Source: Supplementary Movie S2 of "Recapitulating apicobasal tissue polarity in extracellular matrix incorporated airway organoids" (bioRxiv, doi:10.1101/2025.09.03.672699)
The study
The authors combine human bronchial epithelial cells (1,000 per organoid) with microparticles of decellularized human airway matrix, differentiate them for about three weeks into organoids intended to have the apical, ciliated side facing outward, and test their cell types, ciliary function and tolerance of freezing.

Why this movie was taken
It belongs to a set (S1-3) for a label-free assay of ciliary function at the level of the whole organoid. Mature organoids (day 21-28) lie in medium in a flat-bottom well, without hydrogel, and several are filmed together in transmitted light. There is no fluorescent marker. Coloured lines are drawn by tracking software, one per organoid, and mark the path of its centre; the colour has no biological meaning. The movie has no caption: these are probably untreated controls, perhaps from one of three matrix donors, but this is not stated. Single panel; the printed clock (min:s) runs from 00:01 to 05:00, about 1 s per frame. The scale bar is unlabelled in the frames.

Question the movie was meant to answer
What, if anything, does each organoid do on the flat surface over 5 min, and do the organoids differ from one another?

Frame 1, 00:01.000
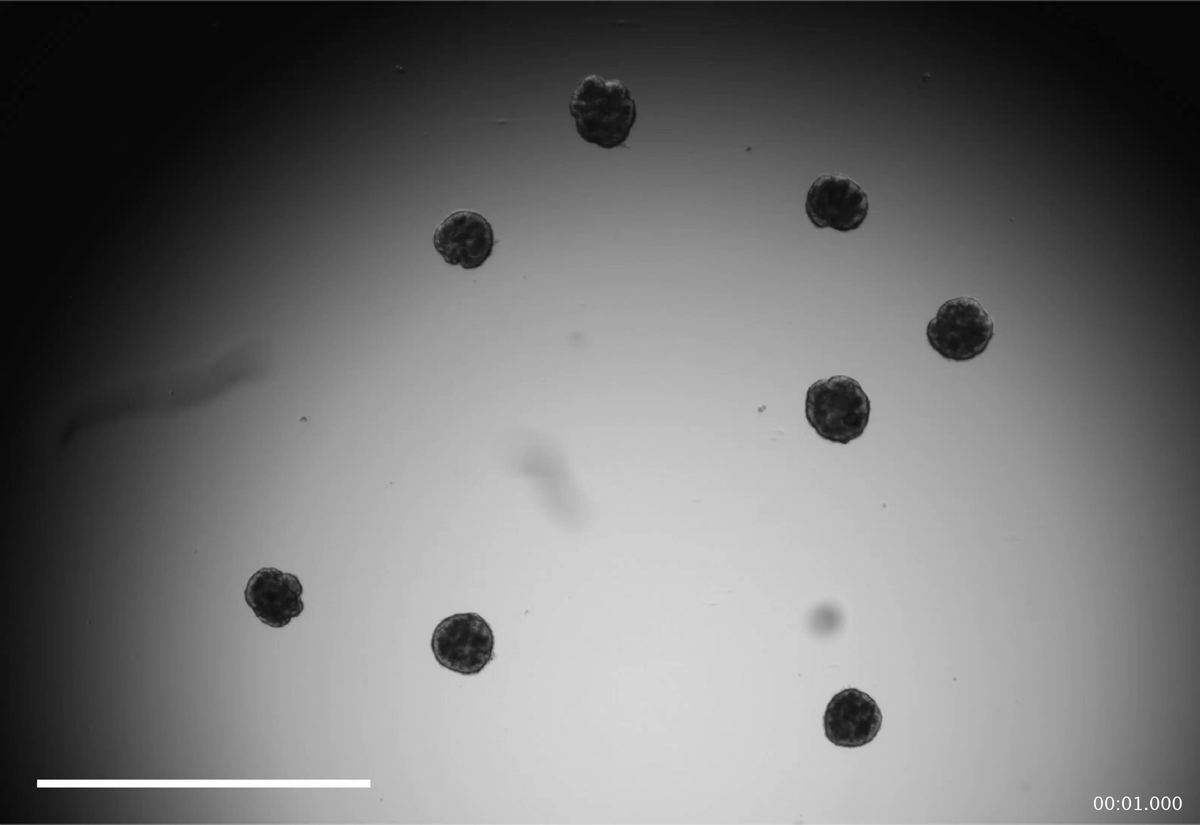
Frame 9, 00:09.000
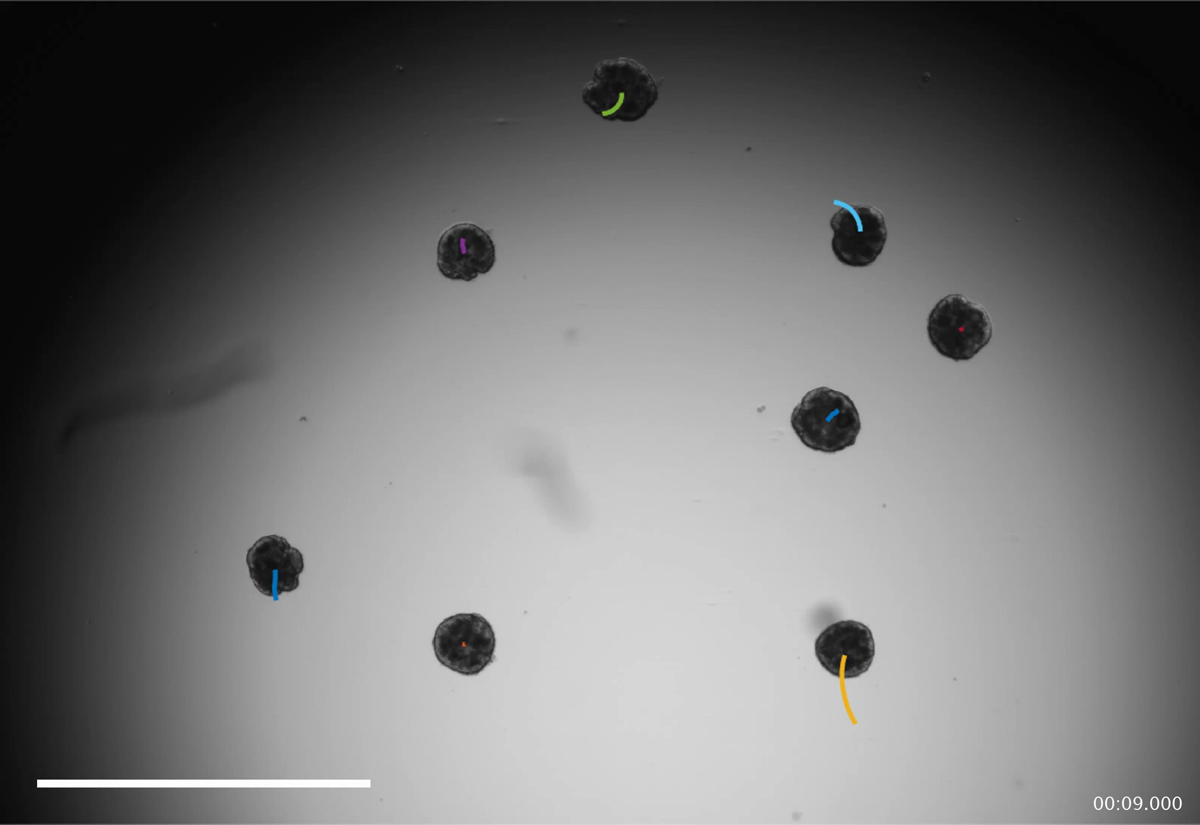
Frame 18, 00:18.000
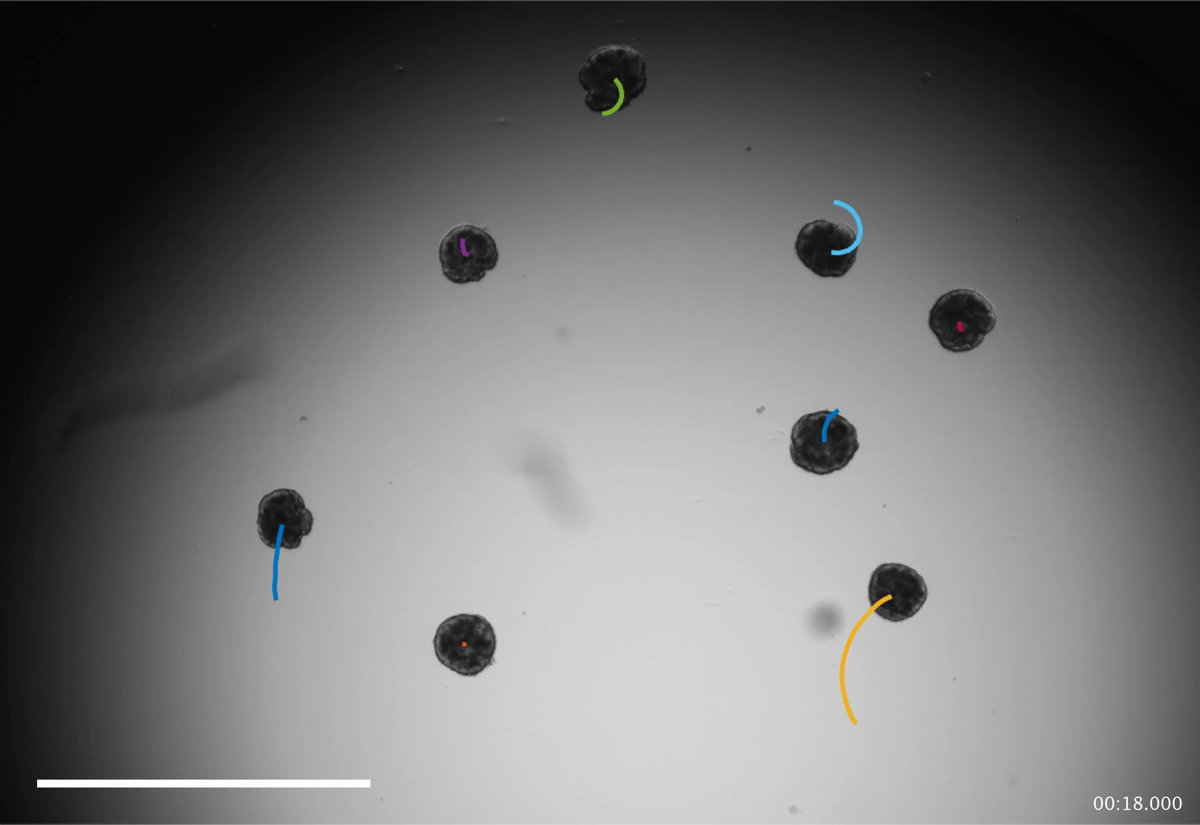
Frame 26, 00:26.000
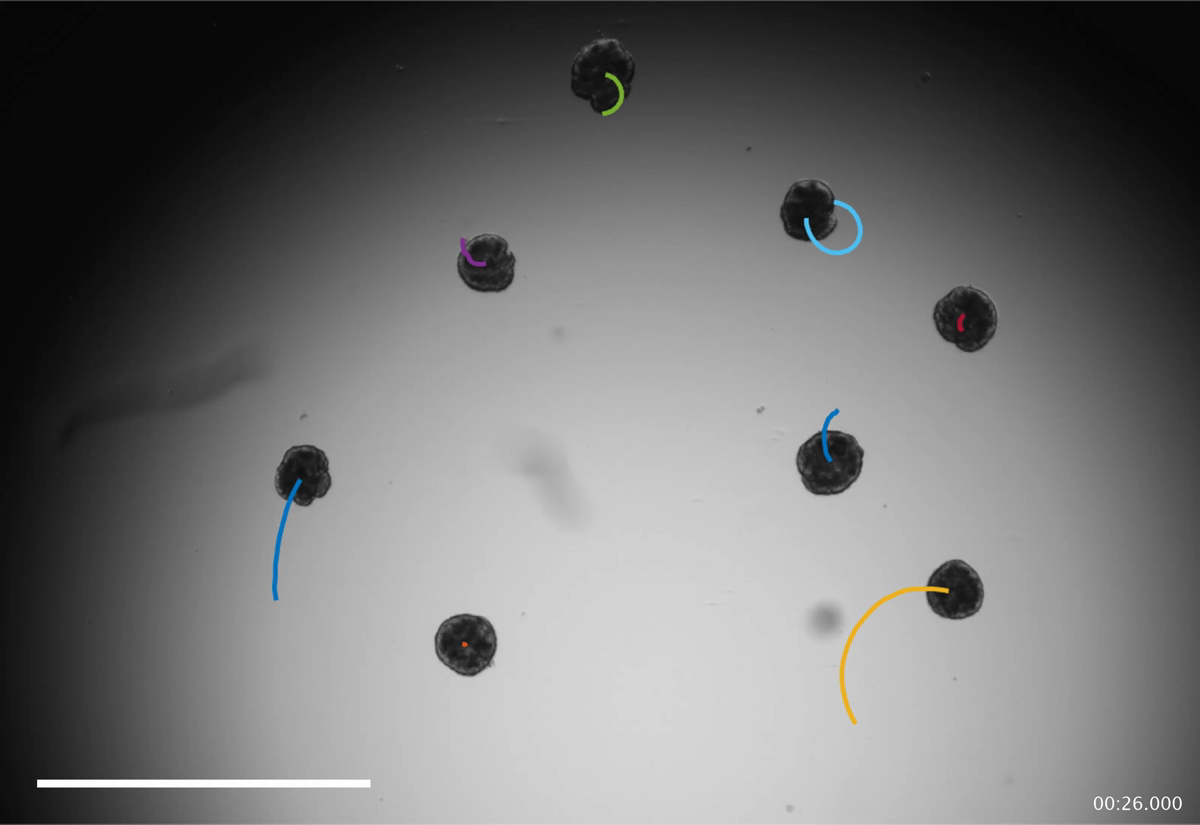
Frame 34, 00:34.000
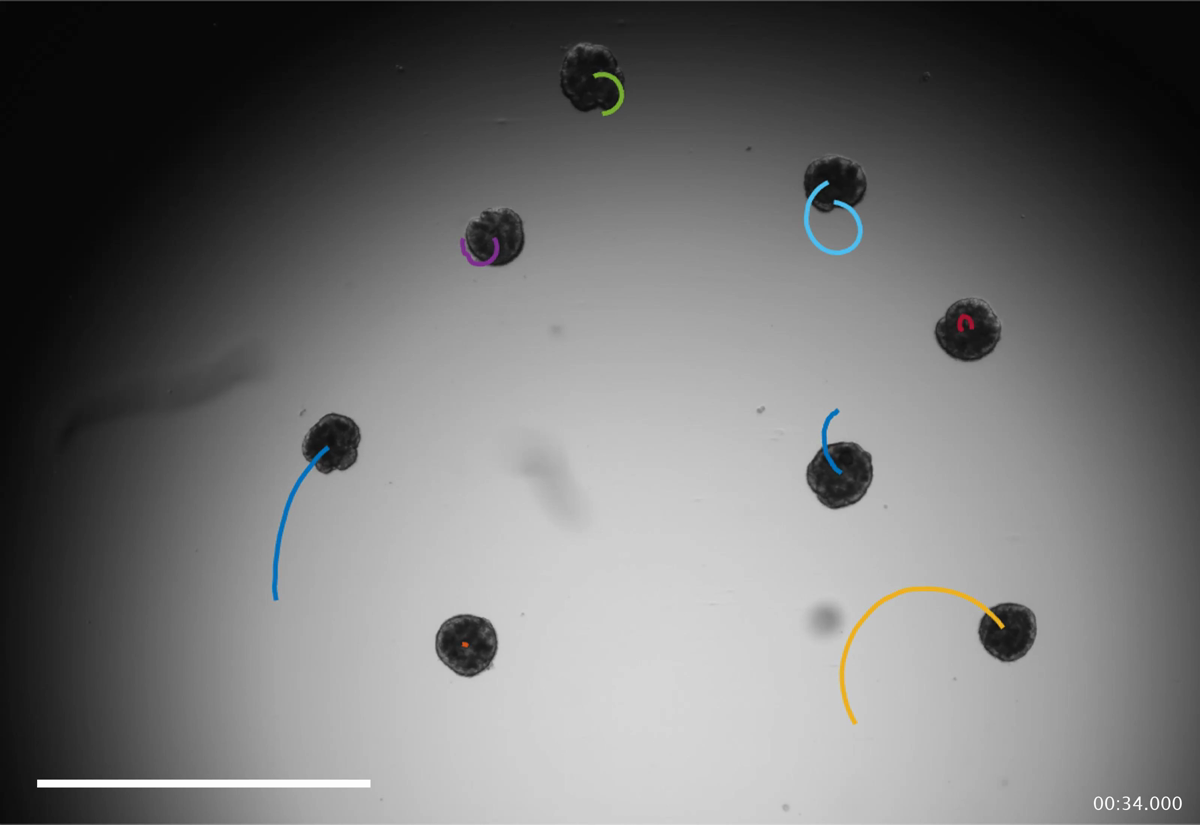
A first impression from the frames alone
Circling centres drift at similar rates on one side of the well, although swimming speeds differ more than tenfold, while rings elsewhere stay put. Seen: the fastest, the spinner, the tight turner and the slower counterclockwise traveller shift their loop centres rightward or up-right at about 0.3-0.5 diameter per min by eye, although the fastest travels more than ten times as fast as the spinner. The counterclockwise ring-follower at the top retraces one ring, and the formerly straight organoid's late small ring (about 02:45-05:00) is retraced without obvious drift. Inference: a drift that does not scale with swimming speed or handedness looks imposed from outside: tilt, floor curvature, convection, or flow pumped by the organoids themselves. Against simple flow: one out-of-focus speck at left of centre seems to creep left, one near the bottom creeps up, and a speck beside the drifting group moves much more slowly. The spatial split extends the note's observation and is unexplained.

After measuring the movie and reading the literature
Circling organoids drift together; some rings stay put
In this well, four of eight ciliated airway organoids swim in loops at speeds differing about eightfold yet all shift their loops slowly to roughly the same side, while two others retrace fixed rings; a common outside push is the leading but untested explanation.

First, what is not tested. The cause of the shared drift cannot be settled here: there is no levelled or rotated plate, no beads at known heights, and no lone organoid in the same position. A significance test of the four directions did not run.

Cilia fixed to an organoid's surface should drive a free body round closed circles. Four of eight organoids in this well instead shift their loops rightward or up and right, at 30-53 um/min, although their speeds range 7.8-fold, from 1.5 to 11.7 um/s (with independent tracking). The spinner goes rightward in nine of nine laps. Both handednesses are included. Stuck specks stay within about 1 um/min, so the image does not move.

Two of eight retrace rings that drift by at most 4 um/min. Their centre lies under the body, as if pivoting on a sticky spot; attachment is inferred. Purple stops and the lower-left one hardly moves. In S1 a fixed ring lies near a drifter, against a purely spatial split.

Is the push from outside? Plotting velocity rather than position, the circle is off-centre in ten of ten free loopers in S1-S3, and matches the lap drift in seven. Three do not match, and one fixed S1 ring is off-centre without drifting. Uneven dwell time gives about 60-70% of the S2 drift, so the test favours, but does not prove, an added velocity.

Simple carriage by flow gets mixed evidence. In S2, 11 of 14 moving specks, and in S1, 5 of 7, go left, opposite to the organoids; in S3, 3 of 3 go down with most organoids. The S2 speck nearest the drifters goes right, but slowly. Speck heights are unknown. Tilt of about half a degree would be enough by a rough calculation, but the fastest organoid, once stopped, did not slide rightward, and sticking must be assumed.

Shared direction is suggestive in S1 (two free loopers) and S3 (one of five hardly drifts), and not seen in S7 or EHNA-treated S6. Chance alignment remains a real rival.

The source paper shows such paths in Figs 5C and 6I but measures only speed. AggreBots, one per well, already showed "progressing spiral motion akin to a loop-de-loop". Left as new is the similar, speed-independent drift of four organoids in one well: mainly a caution that path shape in this assay may include a contribution from the plate. Levelling and rotating it, with beads, would decide.

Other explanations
1. Carriage by flow (convection or ciliary pumping), 0.2. For: in S3 3 of 3 bright-area moving specks go down, (-1,11), (12,57), (-25,22), as most organoids there do; in S2 the one speck beside the drifting group moves right with it, but only at about 9-10 um/min. Against: in S2 11 of 14 listed moving specks go left, e.g. (-24,0), (-18,5), (-24,25), (-54,-26), opposite in x to the organoids; in S1 5 of 7 go left and 1 right, while the drifters go right. Some listed tracks may be false; speck height is unknown, so a flow reversing with height is possible.
2. Independent random drift that happens to align, 0.25. For: n = 4; mixed directions in S7 and S6. Against: 9 of 9 spinner laps; lap coherence 0.90-0.98.
3. Active travel against flow, 0.08. For: opposite x direction of most specks in S1 and S2. Against: the S2 speck nearest the drifters and all three S3 specks.
4. Position in the well, 0.1. For: in S2 the drifters are on the right. Against: in S1 a drifter (44,-33) and a fixed ring (2,-1) lie a few hundred um apart.
5. Neighbour-driven drift: not needed, as AggreBots kept one per well mostly show advancing loops; not excluded here.
6. Stage or tracking artefact: excluded as the cause, although the authors' lines slip off centre in places.

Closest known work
PMC12467051 (AggreBots; opened in passages): the nearest. Same flat-bottom assay with human airway ciliated spheroids, one per well: "Most CiliaBots observed displayed a progressing spiral motion akin to a loop-de-loop". It already has drifting loops, speed, rotation and curvature. Left as new: similar drift direction in four organoids sharing one well, not scaling with speed.
PMC10811512 (Anthrobots; opened in passages): circular, linear, curvilinear and eclectic movers; no shared drift in the passages read.
PMC12910435 (Janus swimmers, gravity near walls), PMC7351478 and PMC5974238 (chiral swimmers in shear): search abstracts only, not opened; possible frameworks.

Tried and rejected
- First segmentation gave no output; replaced by a disk tracker that ignores overlay pixels.
- Suspected the tracker of sticking to the thick yellow ring in S1; crops show the organoid really stopped by about frame 150.
- Loose speck detection gave over 100 mostly false tracks at the dark rim; bright-area list used instead.
- Purely spatial split rejected from S1.
- EHNA organoids as passive flow tracers: some do not move at all (S5; two in S6), so flow is weak or they stick; not decisive.
- Direction significance test did not run (script stopped); no p value is claimed.

